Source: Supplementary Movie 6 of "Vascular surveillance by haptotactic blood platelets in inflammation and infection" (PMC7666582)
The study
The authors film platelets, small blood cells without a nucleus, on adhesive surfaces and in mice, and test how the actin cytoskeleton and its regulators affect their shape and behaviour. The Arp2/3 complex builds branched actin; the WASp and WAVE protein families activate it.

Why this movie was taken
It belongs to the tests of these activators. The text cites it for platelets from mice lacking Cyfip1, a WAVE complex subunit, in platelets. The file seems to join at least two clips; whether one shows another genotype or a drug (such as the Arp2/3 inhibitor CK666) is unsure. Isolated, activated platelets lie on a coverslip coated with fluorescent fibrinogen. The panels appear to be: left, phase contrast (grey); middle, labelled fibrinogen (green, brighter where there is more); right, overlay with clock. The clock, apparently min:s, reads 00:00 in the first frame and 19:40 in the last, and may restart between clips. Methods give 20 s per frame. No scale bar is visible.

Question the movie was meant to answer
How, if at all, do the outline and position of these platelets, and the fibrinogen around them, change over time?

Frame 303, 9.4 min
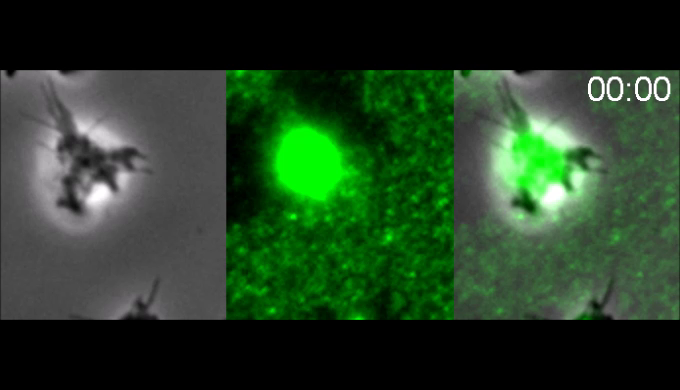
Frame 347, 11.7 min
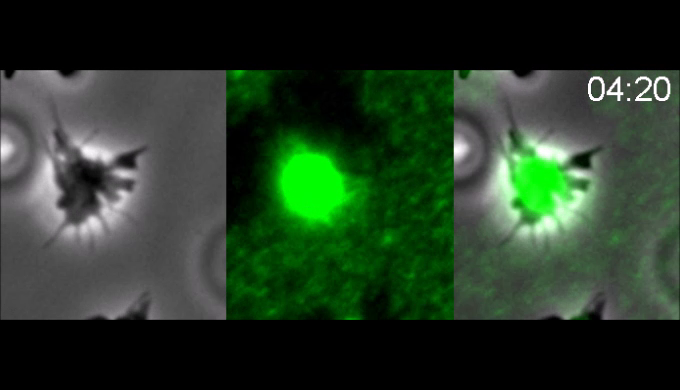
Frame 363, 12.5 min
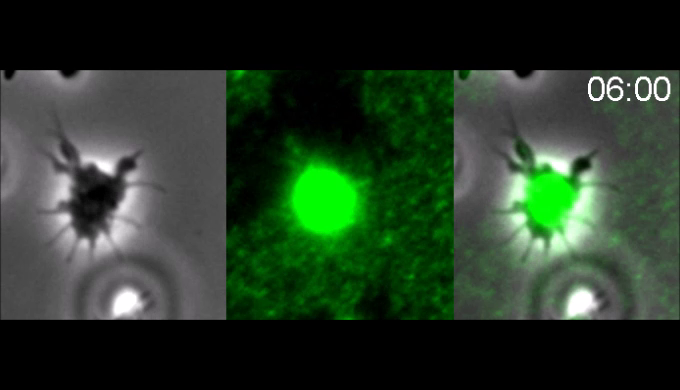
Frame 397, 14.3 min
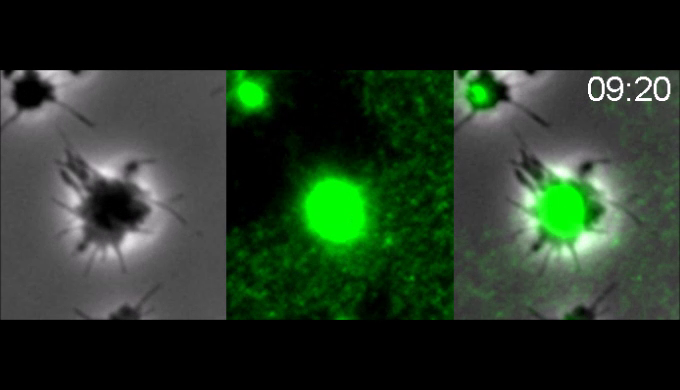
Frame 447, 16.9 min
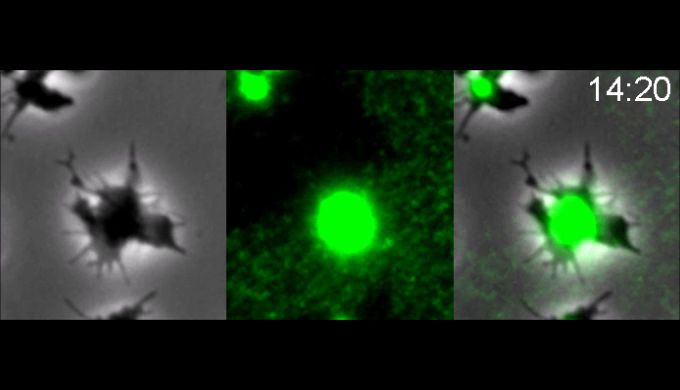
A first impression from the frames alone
A platelet appears to arrive from suspension already carrying a concentrated load of labelled fibrinogen. Seen: a body at the left edge carries bright fibrinogen at 05:20. By 07:40 a rounded platelet with its own saturated deposit sits where the coat was already dark, and by 09:20 it has become a dark body with a long filopodium. Other floating bodies (right at 03:20 and 05:20, below at 06:00, the ring at 06:40) show no obvious fibrinogen signal. Inference: this platelet may have collected coat elsewhere, let go and re-attached, so a migrating platelet's load could travel through fluid and be set down far away. The background describes only adherent platelets. Alternatives: it crawled or slid in from outside the field while loosely attached, or it took up labelled fibrinogen shed into the medium. Whether the bodies at 05:20 and 07:40 are the same is not established.

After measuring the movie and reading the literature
One platelet lands already carrying a fluorescent load
In one event in one clip, a platelet sinks from the fluid onto the glass with a bright green clump, probably labelled fibrinogen, already on it; where it got the clump was not seen.

No movie shows where this platelet got its load, and that test cannot be run on the cropped file. What can be said rests on one landing.

Platelets on a fibrinogen coat pull it off and gather it into a clump. In the Cyfip1-/- clip one platelet reaches the glass with such a clump already on it. At 07:00 it hangs above the focal plane as a phase ring with a defocused green disc; 20 s later both are near focus. Green at the landing spot goes from 1.09 to 2.21 to 3.61 times intact coat in 40 s, then clips. The cell then extends filopodia. A neighbour at the frame edge stays in place during the descent, so it is not the newcomer. Clump area fluctuates without steady growth over the next four minutes, though clipping and focus hide modest changes.

Two details of the first reading fail. The landing spot was not cleared: it kept roughly intact coat brightness until the platelet arrived, with stripped ground beside it. And the bright body at the left edge from 04:40 to 05:40 cannot be tied to the newcomer. The ring at that edge was dark at 04:20, and the ring at 06:40 shows only haze. Elsewhere in the field 10 of 11 floater positions are at background and one is weakly green.

Normal landing looks different in the one clip that shows it. In Movie 4 with CK666, 0 of 3 landing platelets carry a visible load. Two build a clump only over roughly 8-12 minutes, and the third has none by the end. That clip has another drug, a brighter coat and probably another species, and its display caps the ratio near 1.7, so only presence and timing can be compared.

Collection elsewhere, release and re-attachment is the best reading, just under one in two. The main rival is uptake of label in suspension. Most bright objects in the blebbistatin clips glow (139/165 and 45/53 detections), which would favour that rival, but the drug itself fluoresces. The dark floaters here count against it, unless they are red cells. A hop from just outside the frame and non-fibrinogen fluorescence also remain. Nothing shows the load being set down.

The source paper's text, Methods, Fig. 6 and movie legends treat stripping by adherent platelets only. Cells keeping ruptured surface ligand is established with DNA probes (PMC10147940). What is left as new is one platelet seen arriving loaded. The search covered open papers and missed the 2017 Cell paper. Decisive tests: the uncropped recording, and supernatant platelets replated on an unlabelled coat.

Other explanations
1. Label taken up in suspension (shed or residual fibrinogen), about 25%. For: activated platelets bind fibrinogen; bright-object detections with green z>3 are 139/165 and 45/53 in Movie 4's two blebbistatin clips, against 25/87 (CK689), 18/59 (CK666) and 1/19 (CK689 on fibrin) (detections repeat over frames and include adherent cells and halos). Against: blebbistatin aggregates are highly fluorescent (abstract PMC4886532); 10 of 11 other floater positions here are dark, though some may be red cells or one body repeatedly. Low soluble label cannot be excluded, because cleared ground sits at the display floor.
2. A loosely attached platelet or small-clump member rolling or swinging in from just outside the crop, about 15%. Against: the matching defocused ring and green disc put it above the focal plane. A local hop is not excluded.
3. Green that is not fibrinogen (dying cell, autofluorescence), about 8%. Against: it later spreads and extends filopodia. No unlabelled control.
4. Collected from the patch it landed on, about 2%. That patch was intact, but green is present while still defocused. Some extra collection after contact is possible.
5. Splice, saturation or focus artefact, about 2%.

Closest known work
Nearest, opened: PMC7666582, the source paper. Same: platelets strip labelled fibrinogen and carry it as a clump while adherent. Left as new: one platelet seen arriving from suspension with a clump.
PMC10147940 RAD-TGT (opened, word search): cells that rupture surface-bound probes keep the fluorophore, read by flow cytometry. Same principle of a load kept off the surface; differs in DNA probes and no spontaneous platelet re-landing.
PMC13100282, review (opened, word search): migrating platelets bundle fibrin(ogen) and bacteria; no suspended loaded platelet found.
Abstract openings only: PMC9711880 (platelet fibrinogen endocytosis, supports rival 1); PMC4886532 (blebbistatin aggregates fluoresce).
Gaertner 2017 Cell: not reachable; seen only as a citation.

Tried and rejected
- Soluble haze as a test of free label: display floor at 0 in cleared ground.
- Linking the left-edge body to the newcomer: green absent at 04:20, gone at 06:00, haze only at 06:40.
- Automated floater counts in Movie 4 as repeats: mix adherent cells, halos and repeated bodies.
- Comparing load ratios between clips: the CK666 ratio is capped by clipping.
- Blebbistatin clips as positive repeats: drug fluorescence.
- Absolute load, or its loss over time: display saturated.

